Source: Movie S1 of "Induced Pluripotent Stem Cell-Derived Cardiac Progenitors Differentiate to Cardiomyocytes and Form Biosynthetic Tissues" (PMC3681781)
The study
The authors reprogram mouse embryonic fibroblasts into induced pluripotent stem (iPS) cells, add two DNA constructs, and study the heart-lineage cells obtained when the iPS cells differentiate. One construct gives puromycin resistance under an Nkx2-5 cardiac enhancer; the other makes a red fluorescent protein (RFP) under the Myh6 promoter, a cardiomyocyte reporter.

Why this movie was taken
It belongs to the screen of stably transfected iPS clones, which were differentiated and examined for use of the reporter. It shows live cells in a differentiating culture, about the first week after differentiation was started. Red is RFP, marking cells in which the Myh6 promoter is active; cells without RFP are not visible on the black background. Single panel, one colour. No clock or scale bar is seen in the first and last frames; the frame interval and pixel size are not stated. Many frames of the file are repeats. It is not stated whether puromycin had been added to this culture.

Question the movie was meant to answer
How do the RFP-positive cells in the differentiating culture look and behave during the recording?

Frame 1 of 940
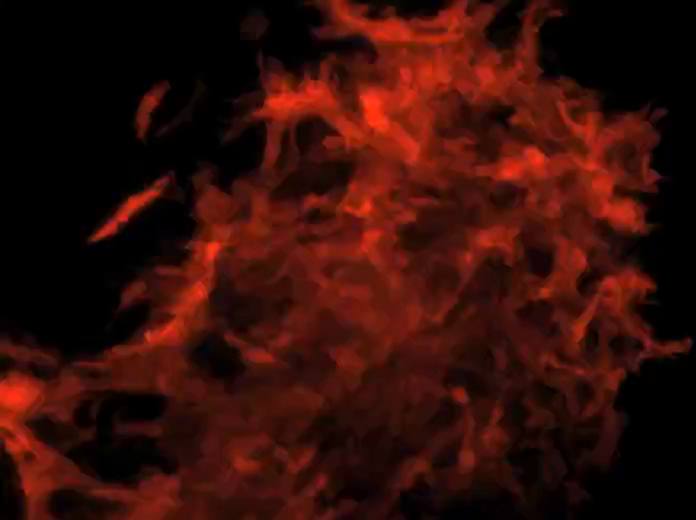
Pluripotent stem cells in this culture are being driven toward heart muscle, and many have already reached the stage at which cardiac transcription factors switch on Myh6, the gene for alpha-myosin heavy chain, a motor of the sarcomere. Its promoter here drives RFP, so the signal reports cardiomyocyte identity, not contraction itself. In mouse stem-cell cultures, cardiomyocytes often begin beating at about the end of the first week: spontaneous depolarisation brings in calcium, calcium releases more from internal stores, and sarcomeres shorten. Gap junctions let neighbours fire together. The movie can test whether these reporter-positive cells do this, singly or as a unit.

At this moment the RFP-positive cells form a broad, apparently multilayered mesh of elongated and branched cells, with strands running out from its edges. A few spindle-shaped cells lie apart from it, a useful comparison: a shift toward the mesh could be a pull passed on by unlabelled cells or matrix, whereas both ends drawing together would point to shortening of their own. RFP varies between cells, probably from differences in promoter activity, transgene expression and tissue thickness. The dark gaps may hold RFP-negative cells or nothing. The dense contacts would suit electrical and mechanical coupling, but a single frame cannot show whether anything is contracting.

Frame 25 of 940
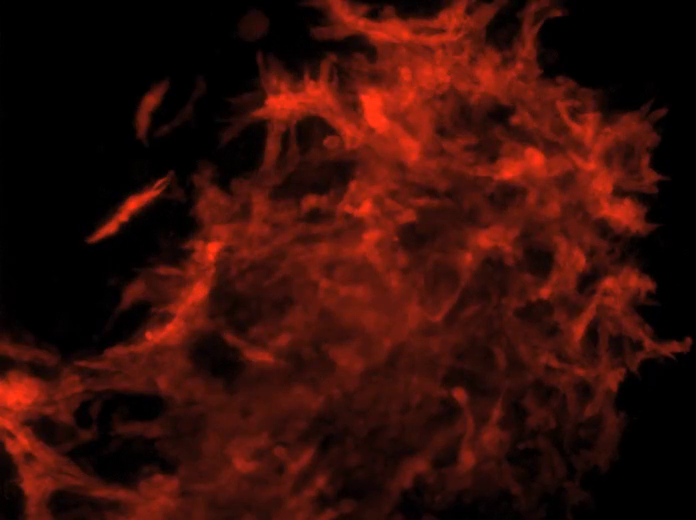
The RFP-positive cells are already beating: near frames 7–9 the cells of the mesh's outer flank, on the side away from the detached spindle cells, are drawn inward, and by about frames 11–13 they are back where they began, resting there through frame 25. Shortening that reverses within a few frames fits a calcium-triggered contraction followed by calcium removal and elastic recoil, although calcium itself is not seen. Migration or outgrowth would leave the cells displaced. The rest that follows is longer than the beat, probably while the membrane drifts back toward threshold. One beat cannot show a rhythm, and whether the detached cells take part cannot be judged in such coarse early frames.

Fine processes and rounded cell bodies now stand out within the mesh, but this is the video compression clearing, not new growth or rising Myh6 promoter activity. The clearer view supports a network of elongated cells in close contact, with thin extensions probably anchoring its margin.

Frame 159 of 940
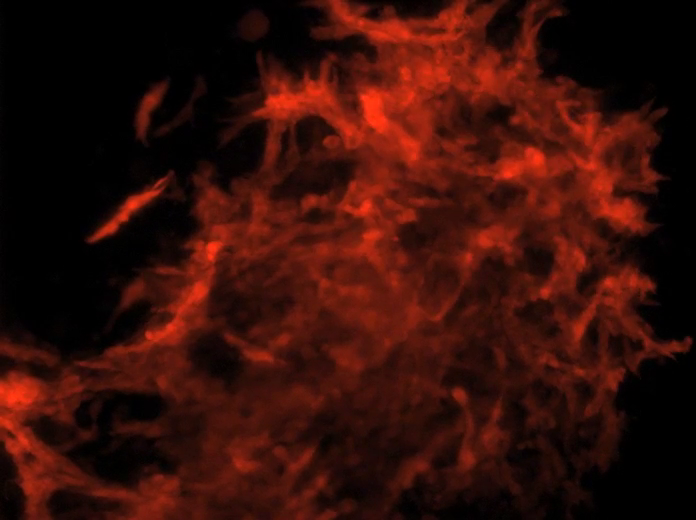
The mesh beats spontaneously and regularly, contracting six times in this interval, near frames 30, 54, 75, 99, 120 and 141, about 21–24 frames apart. A pacemaker somewhere in or next to the network probably re-excites it each time. The outer flank travels furthest, about 1% of the field width, while the upper edge and the margin facing the spindle cells also move toward the mesh interior. Such convergence from several sides is contraction of the tissue, not stage movement. In the last beat the flank starts inward by 137, is furthest in at 141, is back by 143 and rests through 159. Return to the same outline fits sarcomere shortening followed by calcium removal and elastic recoil.

Neighbouring cells moving together suggests shared excitation, probably through gap junctions, although some may be passively pulled. The detached cells are not still: each shifts slightly toward the mesh in every beat, so something unlabelled, cells or matrix, probably links them to it. The nearest spindle cell also becomes a few percent shorter each time, mainly by drawing in its outer end, as a beating cell would. The rate in real time is unknown.

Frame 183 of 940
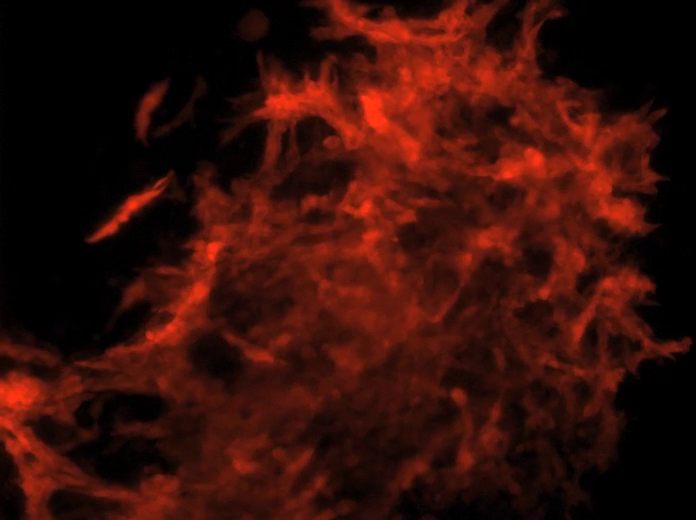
The mesh beats again early in this interval, about 21 frames after the last contraction, so its pacemaker is keeping the pace already seen. At frames 161–163 the marginal cluster and the branching cells on either side are pulled inward. By 165 they are part of the way back, and from 167 they hold their resting shape until about 181. Contraction is brief and the pause much longer, probably while calcium is cleared and the membrane drifts back to threshold. At frame 183 cells deeper in the mesh have begun to shift while the flank's tips still hold, so the next beat is probably just starting.

The same cells move together again, which supports coupling without separating active shortening from passive pulling. The nearest detached spindle cell again shifts toward the mesh and shortens slightly, so its Myh6 reporter activity goes with movement of its own rhythm's timing or the mesh's; the two are not distinguishable from one beat.

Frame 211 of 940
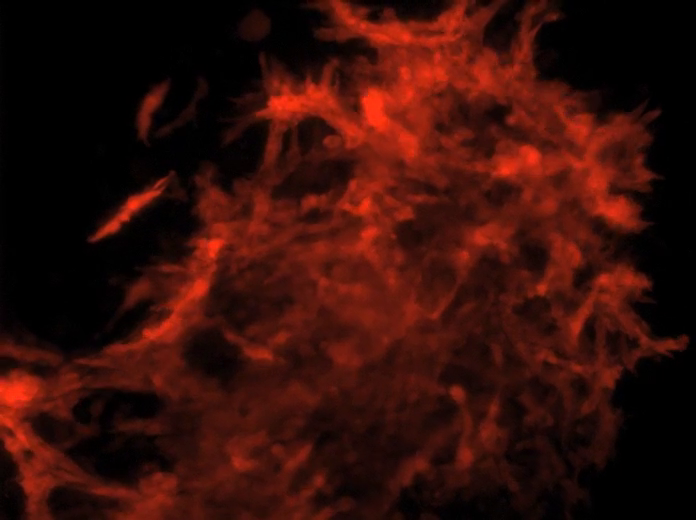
The mesh beats twice here, near frames 186 and 210, with a full rest between, so its rhythm continues at about 24 frames per beat and no beat is missed. At 211 the outer flank is still shortened, with its pointed tips and marginal cluster pulled toward the interior, and recovery is not yet visible.

Almost the whole network takes part. At the onset, near 207, the outer flank and the cells along the mesh's lower side shift toward the lower arm, while the arm itself moves slightly the opposite way, toward them. By 209–211 the motion has turned: lower cells, arm, flank and the branched bundle facing the spindle cells are all drawn toward the dense upper part of the mesh. Opposing motion and a change of direction within one beat suggest regions that contract against each other and not quite together, as excitation spreading across the tissue could produce, although some cells may only be pulled.

The nearest detached spindle cell is shorter at 211 than at rest, its outer end drawn toward the mesh.

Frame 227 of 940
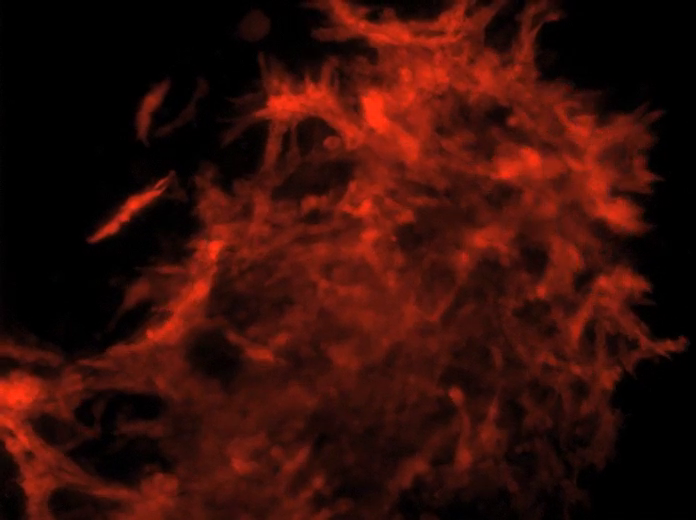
The mesh completes the beat seen at frame 211, rests, and is shortening again by frame 227, so the pacemaker has re-excited it a little sooner than usual. The outer-flank cells let their pointed tips and marginal cluster move back out by about frame 213 and hold that resting shape through 225; at 227 the tips are again well inside their resting line. Return to the same outline each time fits calcium removal, myosin release and elastic recoil of anchored cells.

This beat comes about 18 frames after the last, against roughly 20–24 for the beats before it. The rhythm is therefore fairly regular with some beat-to-beat variation. In immature cardiomyocytes pacemaking often fluctuates in this way, although repeated frames add a frame or two of uncertainty to each interval.

The nearest detached spindle cell has lengthened again during the rest. At 227, with the flank already pulled in, it is still close to its resting length, so any shortening of its own starts after that of the mesh.

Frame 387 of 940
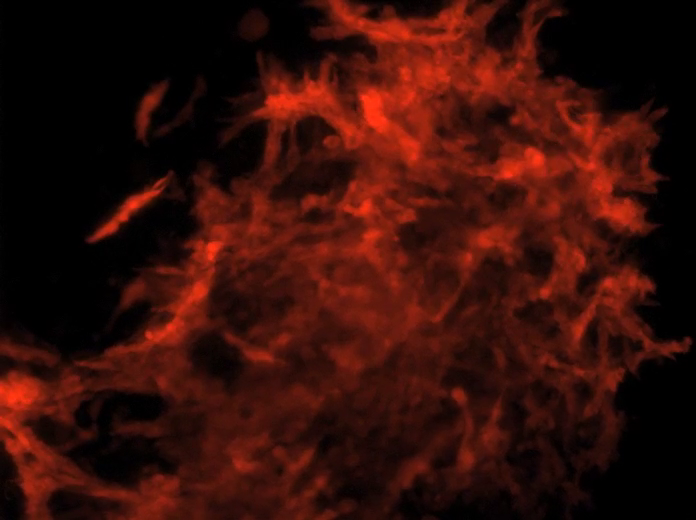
The mesh keeps beating throughout these 160 frames: after the beat under way at 227 it contracts seven more times, near frames 249, 270, 288, 309, 330, 351 and 371, about 18–22 frames apart. Its spontaneous excitation is thus sustained and fairly regular. In the latest beat the outer-flank cells go from rest at 367 to shortened by 369, stay drawn in to 373 and are back at rest by 375, holding through 387. Shortening and recoil each take no more than a few frames, so repeated frames hide which is faster.

Fine cell outlines blur during shortening and sharpen at rest; cells may thicken or leave focus, but compression could do the same.

The mesh keeps its branched architecture and anchored margins, and its RFP level does not visibly change. Stable RFP reports Myh6 promoter history and would not follow each calcium pulse. The nearest detached spindle cell shortens with every one of these beats. Near 371 its outer end moves in while its inner end moves slightly away from the mesh. Both ends coming together is hard to explain by a pull from the mesh alone and suggests that this cell contracts too.

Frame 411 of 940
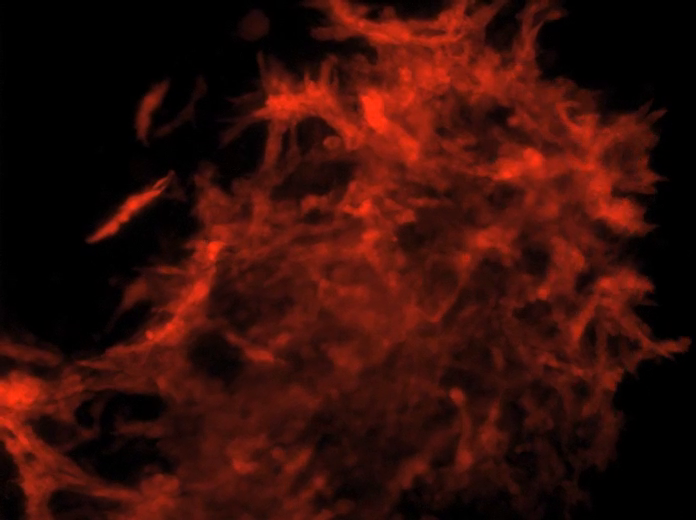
The mesh beats again and is starting another contraction as the interval ends, so its pacemaker keeps re-exciting it. At frames 389–391 the outer-flank cells have drawn the marginal cluster and its pointed tips strongly inward, and bright cells deeper in the mesh shift the same way by a smaller amount. By 395 all have returned, and they hold the same outline through about 409. At 411 the cluster and nearby tips are again inside their resting line, while cells of the lower arm shift slightly the opposite way, toward the rest of the mesh. Early shortening therefore pulls on the tissue from both sides.

This beat follows the one near 371 by roughly 19 frames, and the new one begins about 22 frames later, both within the earlier range, so pacing remains fairly steady.

The graded displacement could reflect active shortening near the flank pulling on deeper cells. The nearest detached spindle cell also shifts toward the mesh and shortens slightly at 389–391, then recovers.

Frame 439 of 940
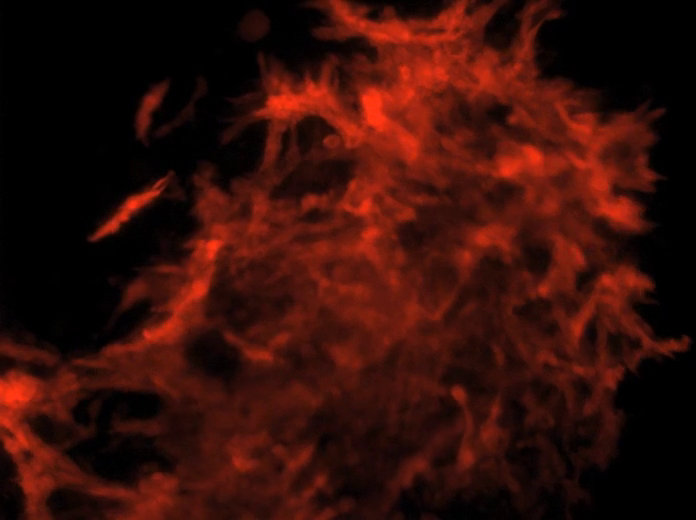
The mesh contracts twice here and is recoiling from the second beat as the interval ends. The shortening that began at frame 411 peaks at 413–415; by 417 the cells are back at their resting outline and keep it to about 433. The next contraction peaks near 435, some 21 frames later, and by 437–439 the outer flank has come part of the way out again. The steady spacing argues for a dominant pacemaker.

Relaxation does not run evenly across the mesh at 439. The outer flank and deeper cells are already recoiling, while the lower arm and the strands around the dark gaps beside it are still drawn toward the arm. The side nearer the arm thus relaxes later, as it would if excitation reached it last, although slower elastic recovery there could look the same.

Fine outlines blur at 439, as in earlier contractions, so small displacements are approximate. The nearest detached spindle cell is clearly shortened at 439, with the outer flank already relaxing, so it too lags behind the flank.

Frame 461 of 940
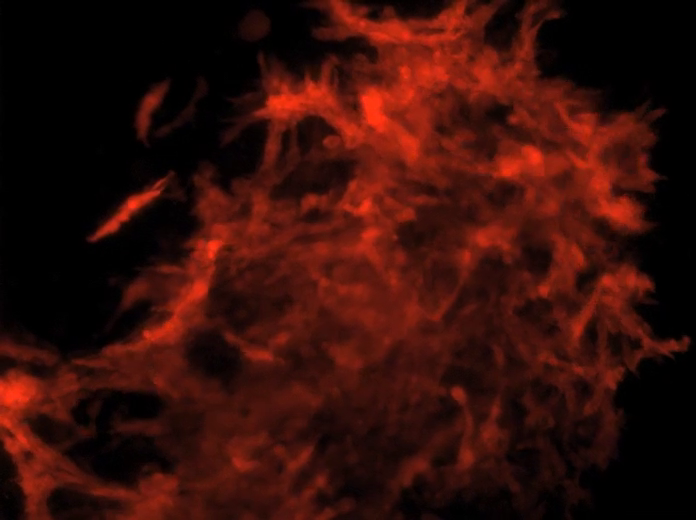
The mesh relaxes from the beat seen at frame 439, pauses, and contracts again just before the interval ends, another complete cycle of shortening, recoil and rest. The marginal cluster and the cells below it on the outer flank are back at their resting outline by about 441–443 and keep it, with crisp cell edges, through 457. The contraction peaks near 459, and by 461 the flank is already more than halfway back, in much the same partly recoiled arrangement as at 439. Return through the same shapes suggests that each excitation recruits much the same cells, pulling against the same attachments.

Since the beat near 371 the contractions have come about 19 to 24 frames apart, a fairly steady pace given a frame or two of uncertainty in each interval.

The nearest detached spindle cell keeps nearly its full length at 459, when the flank is furthest in, and is shortest at 461, when the flank is recoiling. Its inner end has then moved outward, not toward the mesh. A cell that was simply towed would move with the mesh, so this lag supports contraction of its own, triggered slightly later.

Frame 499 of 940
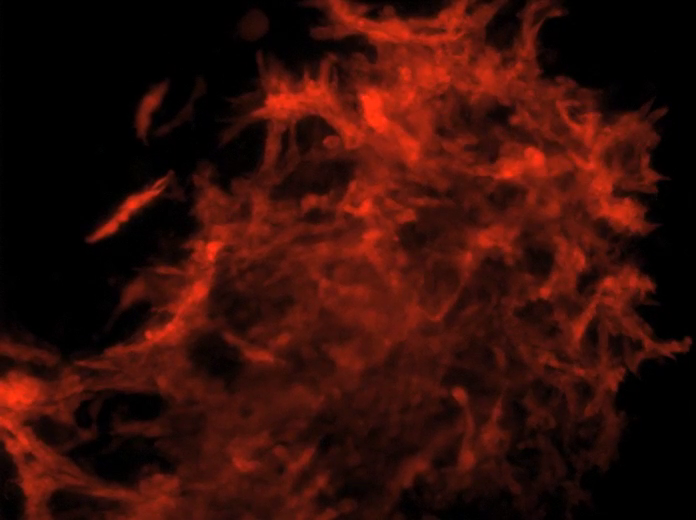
The mesh is at rest after the beat near 459, fires again and settles, so its pacemaker has kept up its recent pace. The outer-flank cells are at their resting outline at 477. They have begun to shorten by 479–481, hold the marginal cluster furthest inward near 483, have largely recoiled by 485 and are at rest from about 488 through 499. The contraction thus fills only part of the cycle. The pause probably covers recovery of calcium stores and the slow drift of the membrane back to threshold.

This beat follows the last by roughly 24 frames, within the recent range. The longest process on the outer margin moves inward at its tip almost as far as the cluster does, so it is not firmly fixed there: its attachment yields under load and then springs back.

The nearest detached spindle cell goes from nearly full length at 479 to several percent shorter at 483, stays short to about 487 while the mesh is already resting, and is fully extended at 499. Its shortening again trails the mesh.

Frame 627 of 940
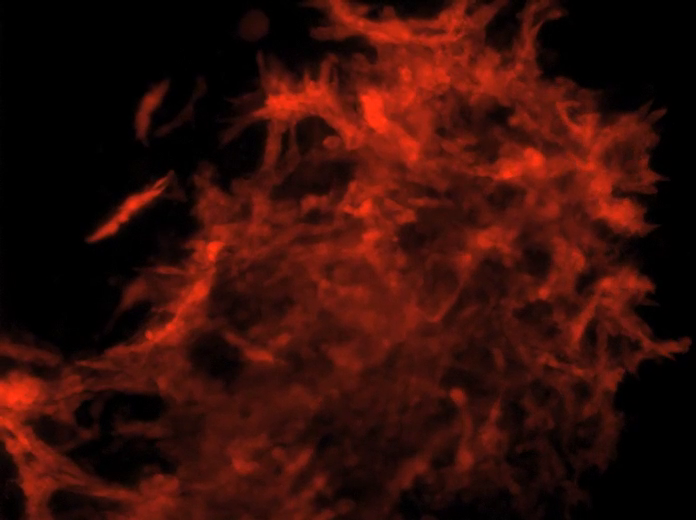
The mesh beats five more times, near frames 510, 537, 561, 582 and 606, and its cells still recoil fully, so neither pacing nor contractility has visibly failed. The first two intervals, about 27 frames each, are the longest so far; the next return to about 21–24. The pacemaker therefore slowed briefly and recovered, a fluctuation whose cause the movie does not show. In the beat near 606 the marginal cluster and the bright cells deeper in the mesh are pulled inward at 605–607, are most of the way back by 609, and hold the resting outline from about 611 through 623. Calcium reuptake and myosin release probably finish within those few frames, leaving a much longer pause before the next excitation.

At 627 the flank is again slightly inward with softened outlines, about 22 frames after the last onset, so the next beat is starting.

The margin's attachments and RFP level show no clear change, giving no sign of detachment or obvious bleaching. The nearest detached spindle cell is shortened at 605–609 and lengthens again as the mesh rests, so it follows the same rhythm.

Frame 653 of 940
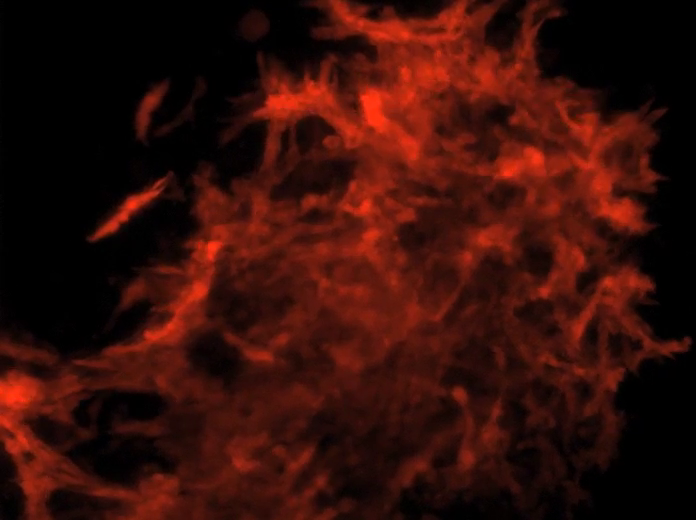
The mesh completes two beats here, and is almost fully recoiled from the second as the interval ends. The shortening that was starting at frame 627 holds the branching cells and marginal cluster of the outer flank furthest inward at 629–631. They are nearly back by 633 and rest through about 645. The flank begins to move again at 647–649, is furthest in at 651 and by 653 has only a little way left to return. The slight inward position at 653 is therefore the tail of relaxation. Contractions near 606, 630 and 651 lie about 24 and 21 frames apart, as a stable dominant pacemaker would give, with a resting phase much longer than contraction.

The nearest detached spindle cell is still clearly shortened at 653, with its outer end drawn in and its inner end displaced outward, although the mesh has almost relaxed. It does not visibly touch the RFP-positive mesh. A delayed shortening with both ends converging fits a cell that contracts itself and receives its trigger late, perhaps through unlabelled neighbours, better than one being towed.

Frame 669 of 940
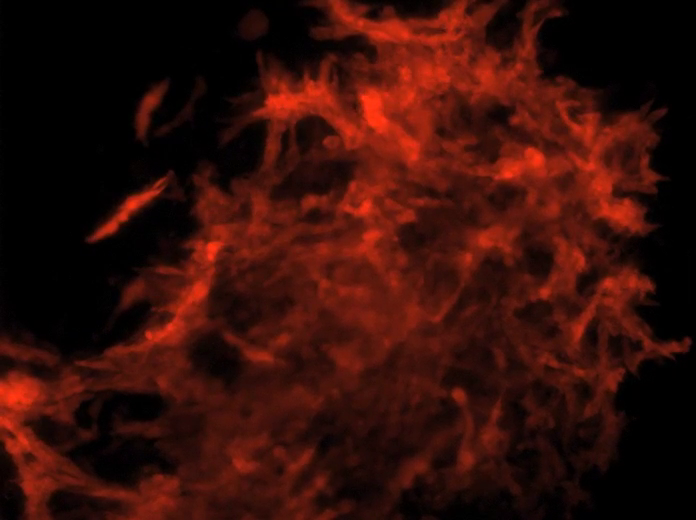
The mesh finishes relaxing from the beat that peaked near frame 651 and then rests for the remainder of the interval. By about 657 the marginal cluster's pointed tip has eased back the last short distance to its outer position, and through 669 the cluster, the branching cells above it and the bright cells deeper in the mesh hold one outline. No new contraction occurs. Relaxation within a few frames followed by a quiet phase fits earlier beats: calcium is probably already cleared and the cells are drifting back toward threshold. With the recent spacing of about 21–24 frames, another beat would be due soon after 670.

The nearest detached spindle cell lengthens by about 5% between 653 and 669, most of it after the mesh has come to rest. Its relaxation, like its shortening, thus trails the mesh, which supports beating of its own on the mesh's rhythm.

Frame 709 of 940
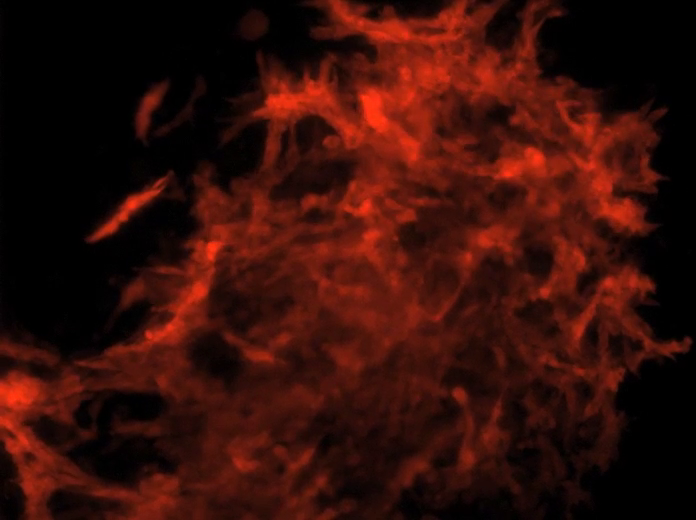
The mesh fires twice and then rests, with contraction again filling only a small part of the cycle. The first beat holds the flank furthest inward at frames 671–673 and is over by 677. The cells then rest to about 691, and by 693 the marginal cluster, the bright cells deeper in and a thin strand further inside have all shifted inward with softened outlines. By 695–697 they are largely recoiled, and they rest from 699 through 709. The two beats lie about 21 frames apart and the first follows the one near 651 by about the same, so the rhythm is steady. Deep and marginal cells shorten within the same step, which suits rapid spread of excitation through gap junctions, although passive pulling could also carry the deeper cells.

The nearest detached spindle cell shortens with both beats. In the second it is only partly shortened at 693, shorter still at 695–697 as the mesh recoils, and longer again by 699, so it repeats the delayed contraction seen before.

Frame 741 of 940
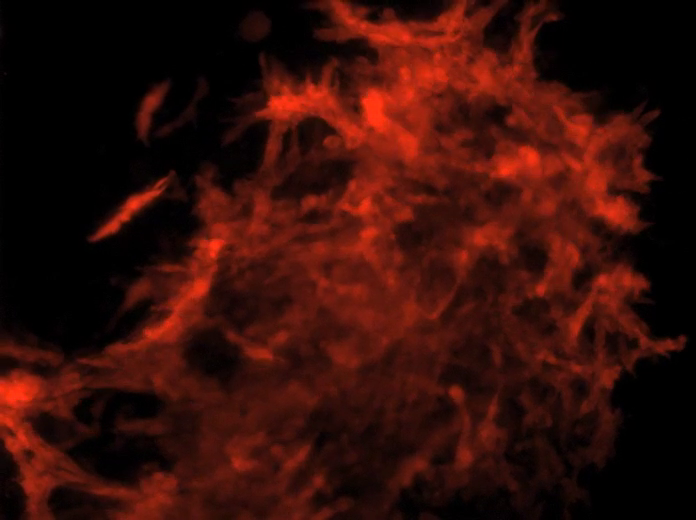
The mesh fires twice in this interval, near frames 717 and 741, each about 24 frames after the beat before, so the usual pace holds. The first contraction is brief: the flank begins to move at 713–715, is furthest in at 717, is mostly back by 719–721 and rests from 723 through about 737. By 741 the pointed tips, the marginal cluster and the bright cells deeper inside have all been drawn inward again. Such an abrupt onset after a long pause fits near-synchronous, calcium-triggered shortening; relaxation of this second beat is not yet seen.

The long marginal process shifts inward at its tip nearly as far as the cluster, so its attachment yields under load.

The nearest detached spindle cell's outer end draws in while its inner end moves much less, as expected from shortening rather than drift. The same happens at the beat near 717. Recurrence with every mesh contraction indicates that it beats on the mesh's rhythm, perhaps through unlabelled coupling.

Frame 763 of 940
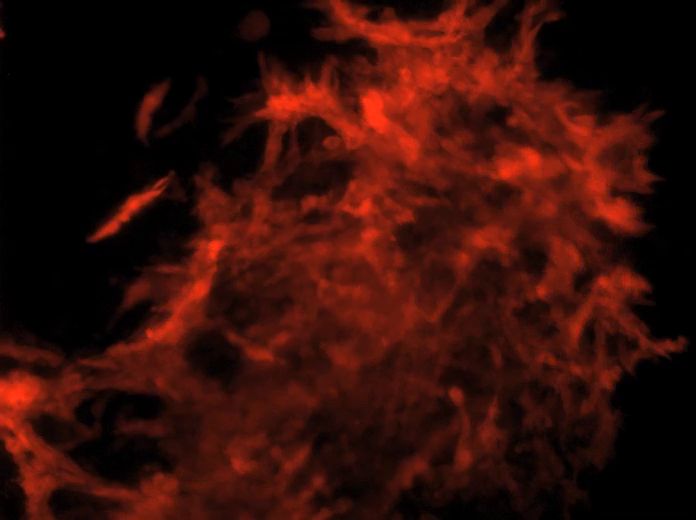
The mesh completes the beat caught at frame 741, rests, and is fully contracted again as the interval ends. The outer-flank cells have made most of their recoil by 743, hold a small remainder at 745 and rest from about 747 through 759. Shortening and recoil each take only two to four frames, so the frames do not resolve which is slower. By 761–763 the cluster and the bright cells deeper in are well inward again with softened outlines, about 21 frames after the last contraction, consistent with the usual pace.

The nearest detached spindle cell runs behind the mesh in both beats. At 743–745 it is at its shortest although the flank is nearly back at rest, and it lengthens only afterwards. At 763 it is close to full length while the flank is strongly drawn in, having so far been shifted toward the mesh more than shortened. A cell that was only being pulled would not shorten after the pull had ended, so it probably contracts on a delayed trigger.

An RFP-positive body enters at the field edge from about frame 750, beyond the spindle cells.

